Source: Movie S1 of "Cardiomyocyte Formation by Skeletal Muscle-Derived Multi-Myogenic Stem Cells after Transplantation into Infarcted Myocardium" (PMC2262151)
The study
The authors sort CD34+/CD45− cells ("Sk-34 cells") from the interstitial spaces of mouse thigh and lower-leg muscle, after gentle collagenase digestion, and test which muscle cell types they can become in culture and after transplantation into infarcted rat heart.

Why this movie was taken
It documents the behaviour of Sk-34 cells cultured by themselves, without heart cells, as background to the co-culture and transplantation tests. Cells were grown for 2 days in liquid IMDM with 20% serum (2×10^4 per 35-mm dish), then in 0.5% methylcellulose with 5% serum and no added cytokines; filmed after 7 days of culture. The view is transmitted light, apparently phase contrast, with no fluorescent marker shown; colours are not labels. Single panel. The first and last frames differ in magnification, so the file probably joins several shots or fields (not stated). Donors elsewhere in the study are GFP-transgenic mice; not stated for this movie. No clock or scale bar; frame interval and playback speed are not given.

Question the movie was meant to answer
Do individual cells move or change shape in this culture, and if so, which cells, how, and with what timing?

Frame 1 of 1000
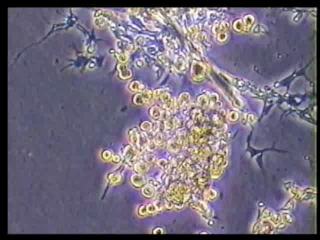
Sk-34 cells come from the connective tissue between muscle fibres, outside the basal lamina where satellite cells sit. In other work they behave as a mixed progenitor population that can yield skeletal muscle, vascular and other mesenchymal cells. Viscous methylcellulose keeps daughter cells near their parents, so proliferation builds colonies, while the drop from 20% to 5% serum probably favours differentiation.

After a week the culture is already heterogeneous. Many cells remain round and phase-bright, piled into a loose colony, which suggests weak attachment to the dish; some may be dividing, poorly adherent or dying, and shape alone cannot separate these. Around them, flattened, phase-dark cells have attached and extended branched processes, some meeting in a network. Along the upper colony, long, thick, parallel-sided bodies resemble young myotubes, which form when myoblasts align and fuse, but no nuclei or striations are resolved, so bundled spindle cells remain possible.

The test is whether any of these cells move. Myotubes with working calcium release and sarcomeres would shorten and relax quickly, either irregularly or rhythmically, whereas crawling and process extension usually take minutes to hours. Neighbours pulled passively must be distinguished from cells generating force. One frame cannot show which, if any, is active.

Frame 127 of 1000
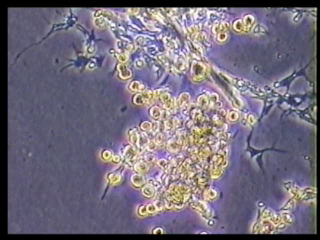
Individual cells in the colony are already contracting, each on its own schedule, while the culture as a whole keeps its arrangement. A round cell near the colony's outer margin twitches about every 20 frames, six times in this interval. A smooth round cell just above it is recovering from a twitch at the start, then gives one more near frame 91, shortening within a few frames and relaxing over about ten to fifteen. At the opposite margin, beside the round cell below the elongated bodies, another packed cell twitches near frames 19, 51 and 83. The small cell at the tip of those bodies also shifts, but irregularly, so its movement could be its own or a pull from something it touches.

Fast shortening with slower relaxation, repeated in place, is what calcium release acting on a contractile apparatus would produce; crawling or process growth would not return to the start. The cells do not share a beat, so a common vibration or refocus cannot explain it, and each cell probably has its own pacemaker activity.

The thick, elongated bodies, which looked the likeliest contractile candidates, do not detectably shorten, and the branched attached cells keep their processes. Contractility therefore shows in round cells, not in the myotube-like shapes, though a tiny twitch in the bodies could be missed.

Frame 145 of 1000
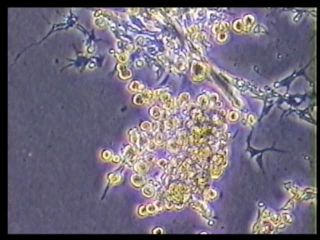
Single cells keep twitching through this short interval while the rest of the culture rests. The packed cell at the colony margin, beside the round cell below the elongated bodies, contracts near frame 129 and has relaxed by about frame 141. The rhythmic round cell at the outer margin relaxes from one beat and enters the next near the end, keeping its spacing of about 20 frames. The smooth round cell above it gives no twitch here, so neighbours close together still act independently.

The thick, elongated bodies keep the same length and outline, and the branched cells beside the colony keep every process, with no ruffling, extension or retraction. The small cell at the tip of the bodies shifts slightly and returns near frame 135 without any shortening of the bodies, so they are not the visible source of that movement.

The contraction is confined to individual cells and is too weak to deform the colony. If the elongated bodies are young myotubes, they are either between calcium releases or not yet able to contract; the stretch is too short to decide.

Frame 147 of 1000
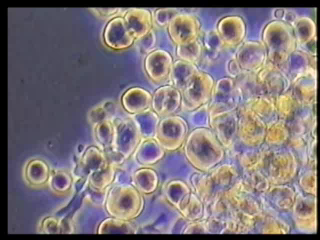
The cells do not jump in size here: the film cuts to a closer view of the same colony's left margin, about 2.5 times larger, so the change carries no information about movement. The outlying pair of round cells, the spindle-shaped cell beside them and the doublet at the upper edge keep their relative places across the cut, so the colony has not reorganised, although the time skipped is unknown.

The round cells now prove very unequal in size, and most have smooth, complete outlines, which argues against widespread blebbing death. Some touch as doublets, perhaps recent daughters held together by the viscous medium, but simple adhesion would look the same. Deeper in, granular cells overlap in several layers.

The elongated bodies have left the view, but the two round cells that twitched at the outer margin are now larger and easier to judge. In other work, cells from mouse skeletal muscle became contractile and cardiomyocyte-like without added cytokines (PMC1074813). Each active cell should change shape in place and perhaps nudge its neighbours.

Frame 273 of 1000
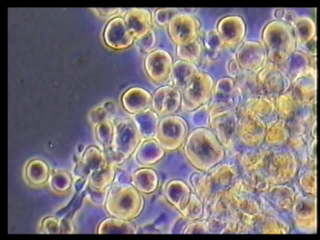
Several round cells are beating independently. The round cell bordering the cell-free gap contracts regularly, about every 22 frames and six times here. Its granular neighbour moves in step with it, either pulled by contact or electrically coupled; the movement is in phase, so this cannot be settled. The smooth round cell twitches once, near frame 155. The vacuolated-looking cell beside it twitches once, near frame 177, and drags the edge of the round cell beneath it. A cell at the inner limit of this view contracts irregularly near frames 185, 225, 243 and 261.

Each event returns to the starting shape, and the outlying pair, the spindle cell and the overlapping pair beside the vacuolated cell stay still meanwhile. Local, reversible shortening with a passive pull on a neighbour fits a contractile apparatus driven by each cell's own calcium release. The different rhythms argue against strong coupling across the colony.

The doublets neither separate nor deepen the boundary between them, and the spindle cell does not visibly crawl. Near the end, edges begin to change in still and beating cells alike, which is refocusing. Beating makes these cells muscle-like, but does not tell skeletal from cardiac.

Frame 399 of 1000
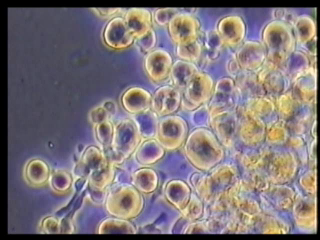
More cells reveal themselves as contractile, each in its own time. The round cell bordering the gap keeps beating about every 20 frames. The vacuolated-looking cell twitches near frames 297 and 363, again tugging the round cell beneath it. One member of the doublet at the colony's upper edge twitches once, near frame 327, slightly displacing its partner. The oval cell near the outer margin gives a single small twitch around frame 365. A large round cell further along the upper edge, quiet until now, begins to shorten near frame 393, so frame 399 shows it contracted.

The spread is wide: one cell fires steadily while others fire once in more than a hundred frames. This fits cells with separate pacemakers at different stages of maturity or excitability, although that reason is a guess. The vacuolated and oval cells fire almost together once, but this single coincidence does not show coupling.

Early in the interval, up to about frame 335, edges change together in every cell, including the still outlying pair, because the focus moves; twitches overlapping that stretch are less certain. The overlapping pair beside the vacuolated cell and the spindle cell show no twitch of their own.

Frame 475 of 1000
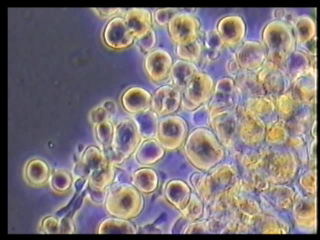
The active cells continue their separate rhythms, now under steady focus. The large round cell on the colony's upper edge, contracted when the interval began, relaxes over some fifteen frames and does not fire again. The round cell bordering the gap beats three more times, near frames 419, 437 and 461. The vacuolated-looking cell twitches once, near frame 419, and pulls the edge of the round cell beneath it. The cell at the inner limit of the view contracts near frames 403 and 451.

With nothing else changing, the full cycle of quick shortening, slower relaxation and return to the same outline is clear evidence of contraction. Shape alone does not predict which cells take part: the overlapping pair near the middle, the marginal spindle cell and the outlying pair stay still beside beating neighbours.

The beats do not spread across the colony. Contact lets one cell tug the next, but most touching cells neither follow nor answer, so electrical coupling is probably weak or patchy. The still cells could be resting muscle precursors, other lineages or cells that fire too rarely to be caught.

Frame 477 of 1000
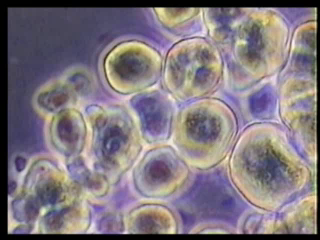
The colony has not reorganised here: the film cuts to a still closer view of the same margin, about twice as large, so the jump in cell size is not swelling or spreading. The vacuolated-looking cell, its smooth round neighbour, the small pair at the edge and the oval cell beneath them keep their relative places, although the time skipped is unknown.

The oval cell looks slightly broader and less tapered at its lower end than before, and a clear, rounded protrusion now shows on the upper edge of the granular cell beside it. These could be a shape change and a bleb, but sharper resolution or a different focal plane could produce both, so neither counts as an event yet.

The closer view does show granular or compartmented cytoplasm in several cells. That may reflect vacuoles, organelles or stress, and no striations are visible. Four cells already caught twitching stay in view: the smooth round cell, the vacuolated-looking cell, the oval cell and the round cell bordering the gap. The enlargement should show which part of each shortens and which neighbours are pulled.

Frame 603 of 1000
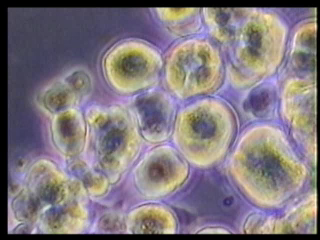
Four neighbouring cells contract here, each on its own schedule. The round cell bordering the gap beats about every 19 frames, and the granular cell touching it moves in step. The smooth round cell, quiet at first, gives two strong twitches, near frames 513 and 563: its free flank, facing the open medium, pulls inward while the side held by neighbours hardly moves. The vacuolated-looking cell twitches once, near frame 515, and the oval cell once, near frame 573.

The smooth and vacuolated cells touch and fire almost together near frame 513, but the second twitch of the smooth cell has no partner, so one cell does not reliably trigger the other. Their separate timing suggests separate pacemaker activity.

Outlines and granules also change across the whole colony near frames 490–520 and again near 545, in still cells as well as beating ones, which fits refocusing. The clear protrusion on the granular cell fades with it, so it was probably a structure at one depth; bleb growth or retraction is not supported. The dark, tapered cell and the large granular cell show only this focus change.

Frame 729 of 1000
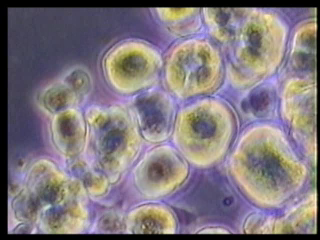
The smooth round cell switches from rare twitches to a regular beat. After a pause of about 75 frames since its last contraction it fires near frames 637, 661, 689 and 719, about every 24 to 30 frames. In each beat its free flank draws in by roughly 3% of the cell's diameter within about six frames, then relaxes over ten to fifteen. The dark, tapered cell beneath it is not visibly pulled, so the force is probably small or taken up by the free surface.

The round cell bordering the gap keeps its own rhythm, about every 20 frames, with the granular neighbour moving in phase. The vacuolated-looking cell twitches once, near frame 633, tugging the round cell beneath it, and the oval cell once, near frame 700. The smooth and gap-bordering cells drift in and out of step, as expected if each is paced from within.

The focus is nearly steady, so these are cell movements. The dark, tapered cell, the lobed dark cell and the large granular cell stay at rest; the lobe neither grows nor retracts. Quick, repeated, self-recovering shortening means some of these cells have working contractile machinery, while their neighbours show none.

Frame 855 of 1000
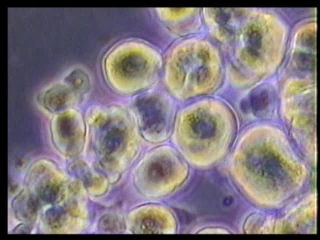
The smooth round cell and the round cell bordering the gap keep beating side by side without sharing a rhythm. The smooth cell contracts near frames 747, 769 and 797 and again near 825; the gap-bordering cell contracts about every 20 frames, carrying the granular cell beside it. The oval cell twitches once, near frame 743, and the small cells at its ends are barely moved. The vacuolated-looking cell, silent through most of the interval, twitches near frame 851, so frame 855 catches it relaxing.

From about frame 815 to 850, granules and edges change throughout the colony and then largely return. Because the isolated outlying pair and the small round body in the cell-free gap change along with the packed cells, a brief refocus explains this better than a twitch spreading through the colony. It overlaps the smooth cell's last beat, so that beat's size cannot be judged.

The dark, tapered cell looks slightly different at the end, but only with the refocus, and its ends and contacts stay put. The small lobe on the other dark cell neither grows, retracts nor separates, so active blebbing is not supported. Contraction remains a property of particular cells, not of the colony.

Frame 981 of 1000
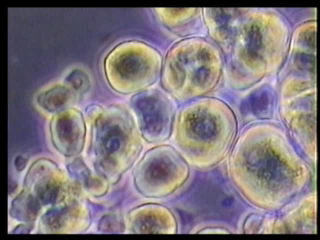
The beating continues while the focus drifts to another depth. The smooth round cell contracts near frames 867, 899, 929 and 961, now about every 30 frames and slightly slower than in the preceding run. The round cell bordering the gap holds its faster rhythm of about 19 frames, with the granular cell moving in step. The vacuolated-looking cell twitches near frame 885, only about 34 frames after its last, and again drags the round cell beneath it; the oval cell twitches near frame 897. Such uneven intervals suggest immature or intermittent pacemaking, which is a guess.

Between about frames 860 and 905 edges and granules also shift gradually in packed cells, in the outlying pair and in the small body in the gap alike, then hold steady. This is focus, and it differs from the beats, which are quick, local and fully reversed.

The clear protrusion on the granular cell returns with this plane, supporting a persistent structure at one depth. The lobe on the other dark cell blends into its outline, so its earlier distinctness was probably focal, not blebbing. The dark, tapered cell changes only with the refocus and does not shorten.

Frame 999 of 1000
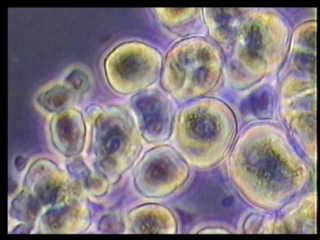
Three neighbouring cells contract one after another in the closing frames. The round cell bordering the gap beats near frame 987, with the granular cell beside it moving in step. The vacuolated-looking cell twitches near frame 989, shifting its outline and partitions together and dragging the edge of the round cell beneath it, and has mostly relaxed by the end. The smooth round cell, silent since about frame 961, starts to contract in the last frame: its upper flank pulls in while its contact with its neighbours holds.

The dark, tapered cell beneath the smooth cell is not one of the active cells. It keeps its flank, interior and contacts through this interval. Its indented look compared with much earlier frames came with the change of focal plane, which altered every cell.

The three cells fire at different times although two of them touch, so the activity remains individual, with passive tugging and no wave through the colony. Repeated shortening and relaxation shows working contractile machinery; whether it is of skeletal or cardiac type cannot be read from shape.

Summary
Sk-34 cells are interstitial muscle progenitors; in other work they yield skeletal muscle, vascular and nerve-sheath cells (PMC3948784). After 7 days in methylcellulose, this culture holds loosely attached round cells in a piled colony, branched cells attached to the dish, and thick elongated bodies that may be young myotubes (frame 1). The colony keeps its arrangement, but several round cells beat within it.

The file joins three views of one colony, cutting near frames 147 and 477, with unknown time skipped. The same round cells can be followed across the cuts. One round cell, bordering a cell-free gap, beats about every 20 frames in all three views. A smooth round cell twitches rarely at first, then beats about every 22–32 frames from frame 637 until about frame 961. A vacuolated-looking cell, an oval cell and others twitch singly or irregularly. Refocusing changes all cells together near frames 261–335, 490–550 and 815–905, and is separate from the beats.

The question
Yes: individual cells move, by contracting in place. At least seven do so: the gap-bordering cell, the smooth round cell, the vacuolated cell (for example frames 177, 363, 419, 633, 885, 989), the oval cell (365, 573, 700, 743, 897), one member of the upper-edge doublet (327), a large round cell on that edge (393–399), and an irregular cell deeper in. In the smooth cell, shortening takes about six frames and relaxation ten to fifteen, and the free flank moves by about 3% of the diameter. Rhythms differ, and the smooth and gap-bordering cells show no fixed phase, so beating is individual and asynchronous. In the authors' co-culture movie with heart cells, by contrast, a whole sphere contracts together. If playback were near real time at 30 frames per second, the steadiest cell would beat about 1.5 times per second; the true rate is unknown. No cell visibly divides or migrates, and the elongated bodies and branched cells do not detectably contract.

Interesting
1. Adjacent cells keep different rhythms, yet the granular cell beside the gap-bordering cell moves exactly in step with it (frames 541–793). It could be pulled, electrically coupled or itself contractile. The shared timing is clear; its cause is not. Calcium imaging, with a gap-junction blocker and a contraction blocker tested separately, could tell.

2. The smooth cell goes from single twitches (frames 513, 563) to regular beating (from 637). Pacemaker activity may be unstable in immature muscle cells, or handling and focusing may have disturbed it. The change is clear; the explanation is a guess. Longer undisturbed filming with membrane-voltage or calcium dyes would test it. Cardiac and skeletal markers, with sarcomere staining of the same cells, would show which muscle type beats.

3. One beating round cell appears divided into internal compartments that persist through refocusing (frames 475, 729, 999), and it pulls the round cell beneath it. The compartments could be vacuoles, several nuclei or overlapping cells. I am fairly sure the structure is real, but not what it is. Confocal stacks with membrane, nuclear and lysosomal dyes would distinguish these.

